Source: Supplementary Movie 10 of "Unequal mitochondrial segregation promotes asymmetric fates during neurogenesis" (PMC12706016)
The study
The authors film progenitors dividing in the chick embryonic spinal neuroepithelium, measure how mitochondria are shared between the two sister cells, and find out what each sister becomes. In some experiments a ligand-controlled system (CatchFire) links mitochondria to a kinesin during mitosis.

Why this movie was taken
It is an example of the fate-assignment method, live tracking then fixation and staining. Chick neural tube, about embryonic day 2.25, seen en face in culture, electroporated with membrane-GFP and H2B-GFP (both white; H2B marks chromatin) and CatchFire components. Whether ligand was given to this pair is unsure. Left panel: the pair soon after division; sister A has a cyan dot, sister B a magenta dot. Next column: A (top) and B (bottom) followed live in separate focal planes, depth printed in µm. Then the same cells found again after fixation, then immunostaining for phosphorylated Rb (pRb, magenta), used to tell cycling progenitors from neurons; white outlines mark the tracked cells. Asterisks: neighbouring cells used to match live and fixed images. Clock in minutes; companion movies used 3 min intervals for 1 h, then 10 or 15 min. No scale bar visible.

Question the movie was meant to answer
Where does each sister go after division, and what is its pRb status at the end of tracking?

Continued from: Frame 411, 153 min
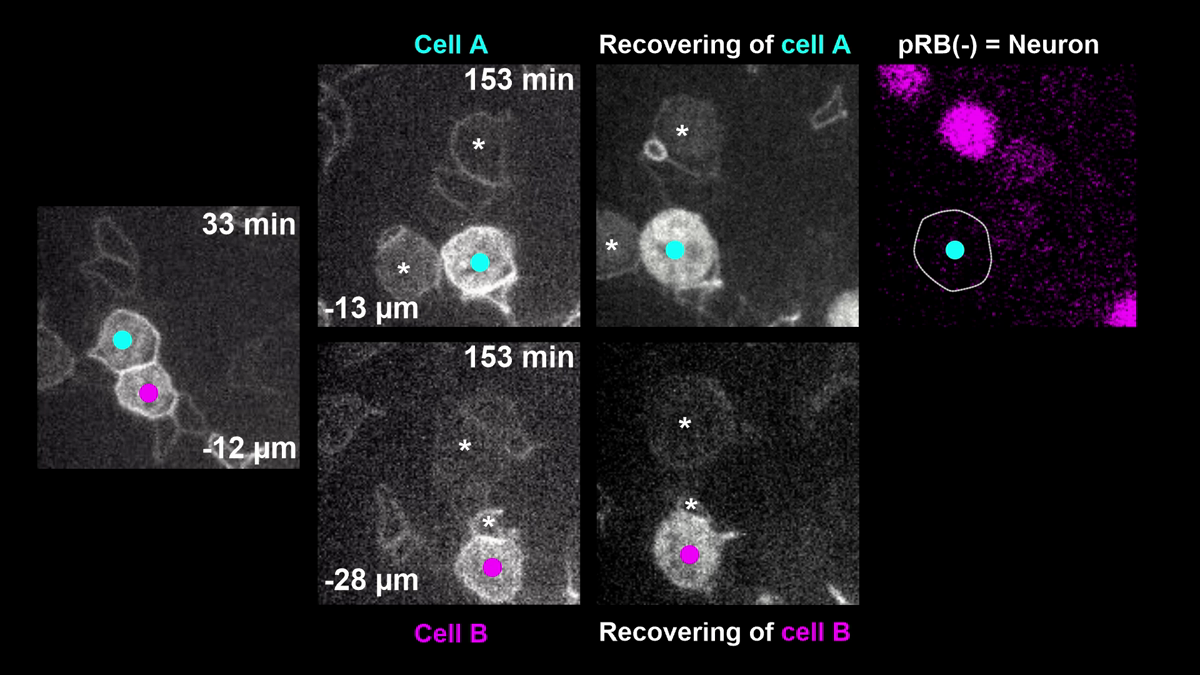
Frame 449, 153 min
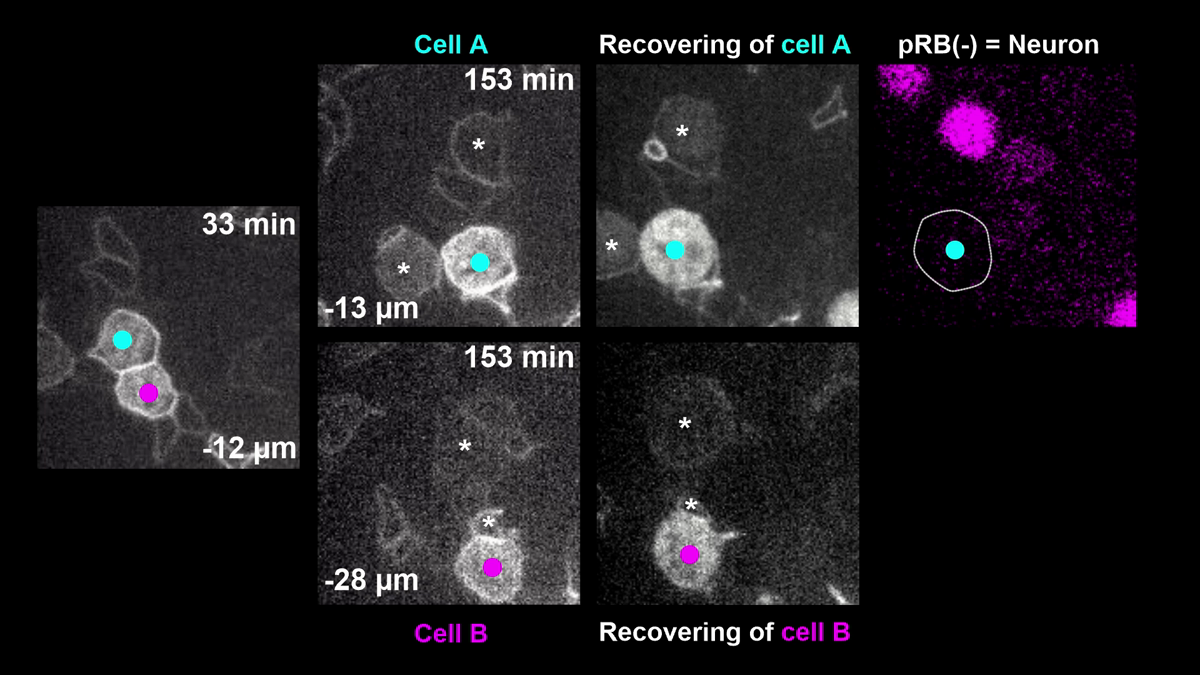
Neither sister changes here. The same last live and fixed views of A and B are held, so no new biological time passes and B's pRb status is still not shown.

The held views do allow B's match to be checked. After fixation, B still abuts the small asterisked profile, with the larger, fainter neighbour beyond it in nearly the same direction, so the identification stays plausible. It rests on fewer clear contacts than A's, because the neighbours are dim at this depth. B's H2B-GFP fills a rounded interphase nucleus without condensed or fragmented chromatin, so B has neither visibly entered mitosis nor begun dying. A short membrane spike at B's edge is clearer after fixation and could be a small protrusion or a neighbour's process.

B's fate therefore remains open: its deeper nucleus is compatible with either a G1 or S-phase progenitor or a young neuron.

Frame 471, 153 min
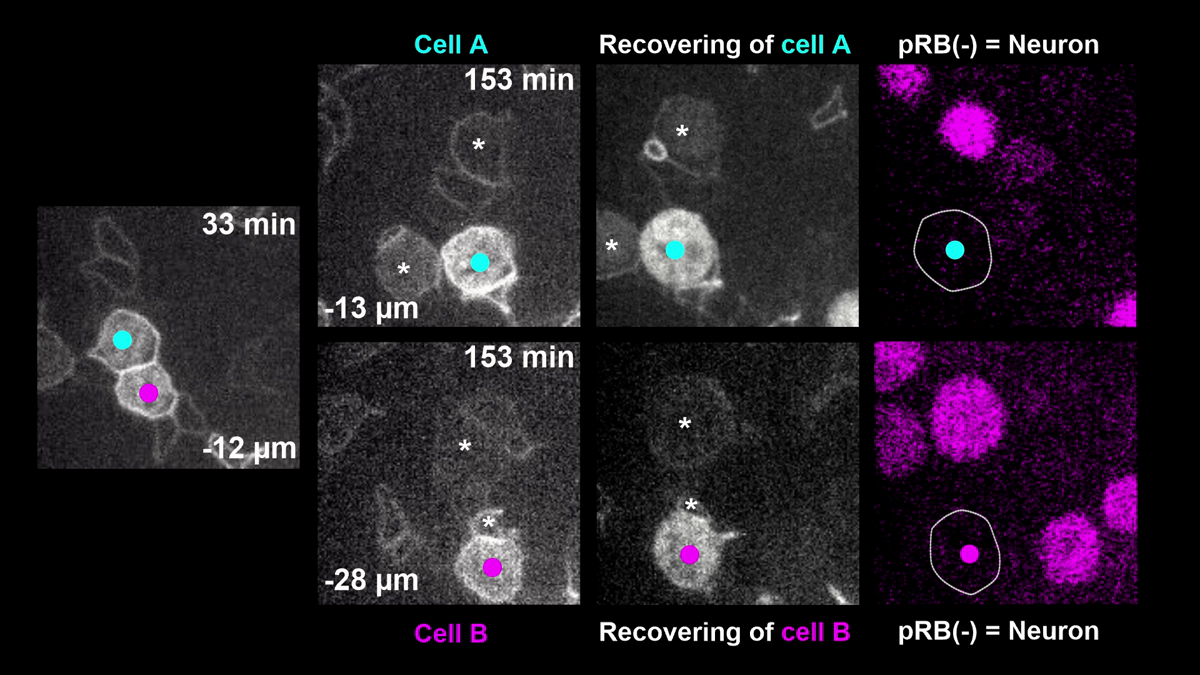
Cell B also lacks detectable phosphorylated Rb, so both sisters have probably failed to reactivate the CDK activity that commits a cell to S phase. The authors score each as a neuron, making this a symmetric neurogenic division. Inside B's outline the pRb signal is near background, although H2B-GFP showed a full nucleus there. The larger asterisked neighbour and several unlabelled nuclei are clearly positive, so the antibody worked at this depth. The small asterisked profile touching B is also negative, as expected if it is a process of A with no nucleus at this level.

The roughly 15 µm offset between the sisters' nuclei therefore came with the same pRb status, so nuclear depth did not distinguish their fates. The sisters are the same age, however, and both could still be progenitors in early G1. The positive neighbours may be later in the cycle and cannot exclude this. That depends on the unshown fixation time. Without a mitochondrial marker, the pair cannot link inheritance to fate.

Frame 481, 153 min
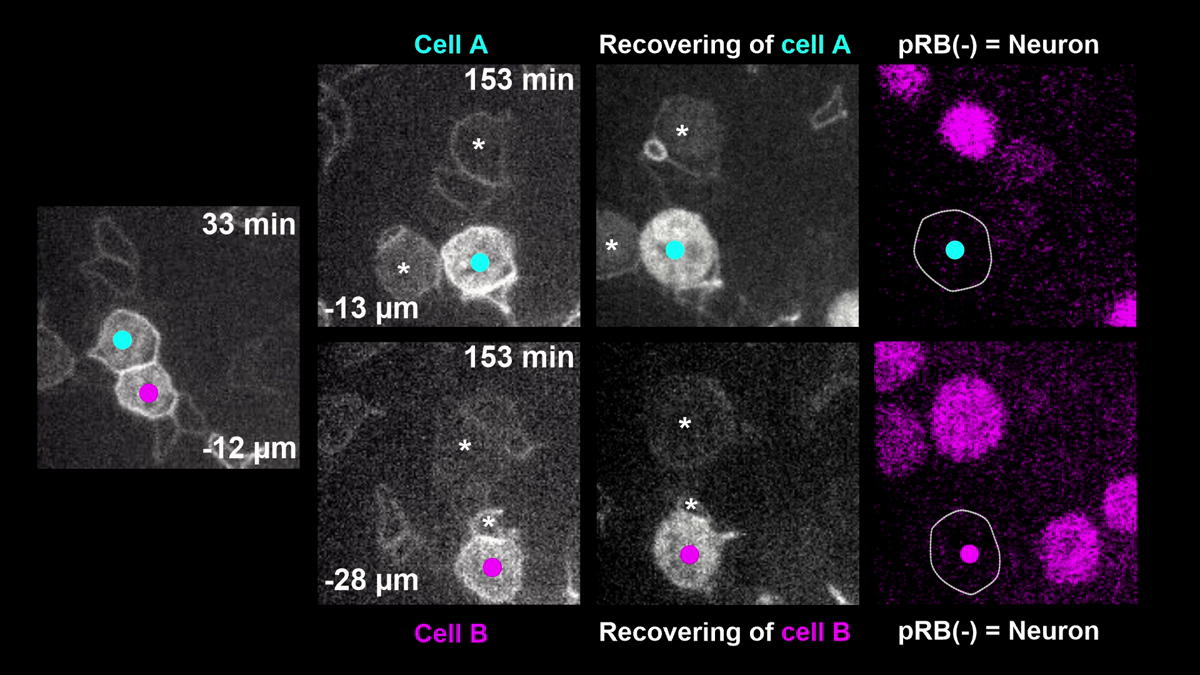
Neither sister changes here. The final live, fixed and pRb views of A and B are simply held, so no new biological time passes and the reading of two pRb-negative sisters stands.

The held stain does show that Rb phosphorylation varies among the surrounding nuclei. One unmarked nucleus near A's strongly positive neighbour is only weakly stained, and B's positive neighbours also differ in brightness. They may be at different cell-cycle stages or cut at different levels. A and B both fall below even that weak nucleus, close to background, so neither looks like a borderline positive.

That supports the authors' call of two neurons but does not remove the early-G1 alternative, because the time of fixation is still not shown. Since it is also uncertain whether this pair received ligand, its outcome cannot be credited to CatchFire linking mitochondria to the kinesin.

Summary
Spinal progenitors divide at the apical surface, then their daughters re-extend and move their nuclei basally. Each daughter either phosphorylates Rb and re-enters the cycle or differentiates. At 0 min A and B are rounded telophase or very early G1 sisters, with compact H2B-GFP chromatin and a closed furrow. By 12–24 min their chromatin has decondensed and their profiles have narrowed, probably because the bodies lose their mitotic swelling and elongate, and partly because a deeper level is cut. At 33 min one plane at -12 µm cuts both nuclei. By 43 min B's nucleus leads (-17 against -13 µm), and A is only an empty membrane outline at B's level. A's nucleus then stays between -9 and -13 µm, while B's reaches -22 µm by 63 min and -28 µm by 153 min, probably moving basally. The offset is already about 13 µm at 83 min. The bodies apparently stay in contact through thin processes. After fixation both have interphase nuclei without detectable pRb, although neighbouring nuclei stain, so the authors score two neurons.

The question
The movie answers this partly. It clearly shows where the nuclei go: together at -12 µm at 33 min, parted at 43 min, and about 15 µm apart at 153 min. "Basal" is a strong inference: the depth reference is not stated here, but the paper's other movies count planes from the apical surface. The final stained panels clearly show both sisters pRb-negative, with positive nuclei in each plane. A's match after fixation is convincing; B's is plausible, with dimmer landmarks. Neuronal fate is less certain. In chick spinal cord at E3, all progenitors of a cohort become pRb-positive only 4.5 to 6 h after mitosis (PMC12852696), and these sisters were tracked for about 2.5 h with fixation time not shown. Against that, both sisters of a companion pair are positive after 169 min of tracking. With no mitochondrial marker and unknown ligand status, the movie cannot link this outcome to mitochondrial inheritance.

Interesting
First, sisters of the same age and pRb status place their nuclei about 15 µm apart, and the split begins by 43 min. In chick spinal cord, early G1 nuclei leave the apical side either slowly or fast, one sister can do each, and most followed nuclei of both kinds re-enter S phase (PMC6051746). Depth also fails to sort fate in the companion pairs, where pRb-positive sisters end at -19, -27 and -31 µm and a negative one at -35 µm. Local crowding, or unequal inheritance of the basal process, may set depth here. The offset is solid, the cause a guess. Tracking many pairs with full z-stacks and basal-process labelling would test it.

Second, the sisters seem to stay in contact while their nuclei separate, which could permit Notch signalling between them. Contact is clear early but inferred later, from thin profiles. Labelling each sister differently, with a live Notch reporter, would test it.

Third, the asterisked neighbour touching A has H2B-GFP but no pRb in the part within the frame, and other nuclei stain weakly. These could be early-G1 progenitors or young neurons, which bears on how specific negative pRb is. The variation is visible, its meaning uncertain. Timing pRb return after mitosis at this stage and co-staining later for HuC/D would separate these.

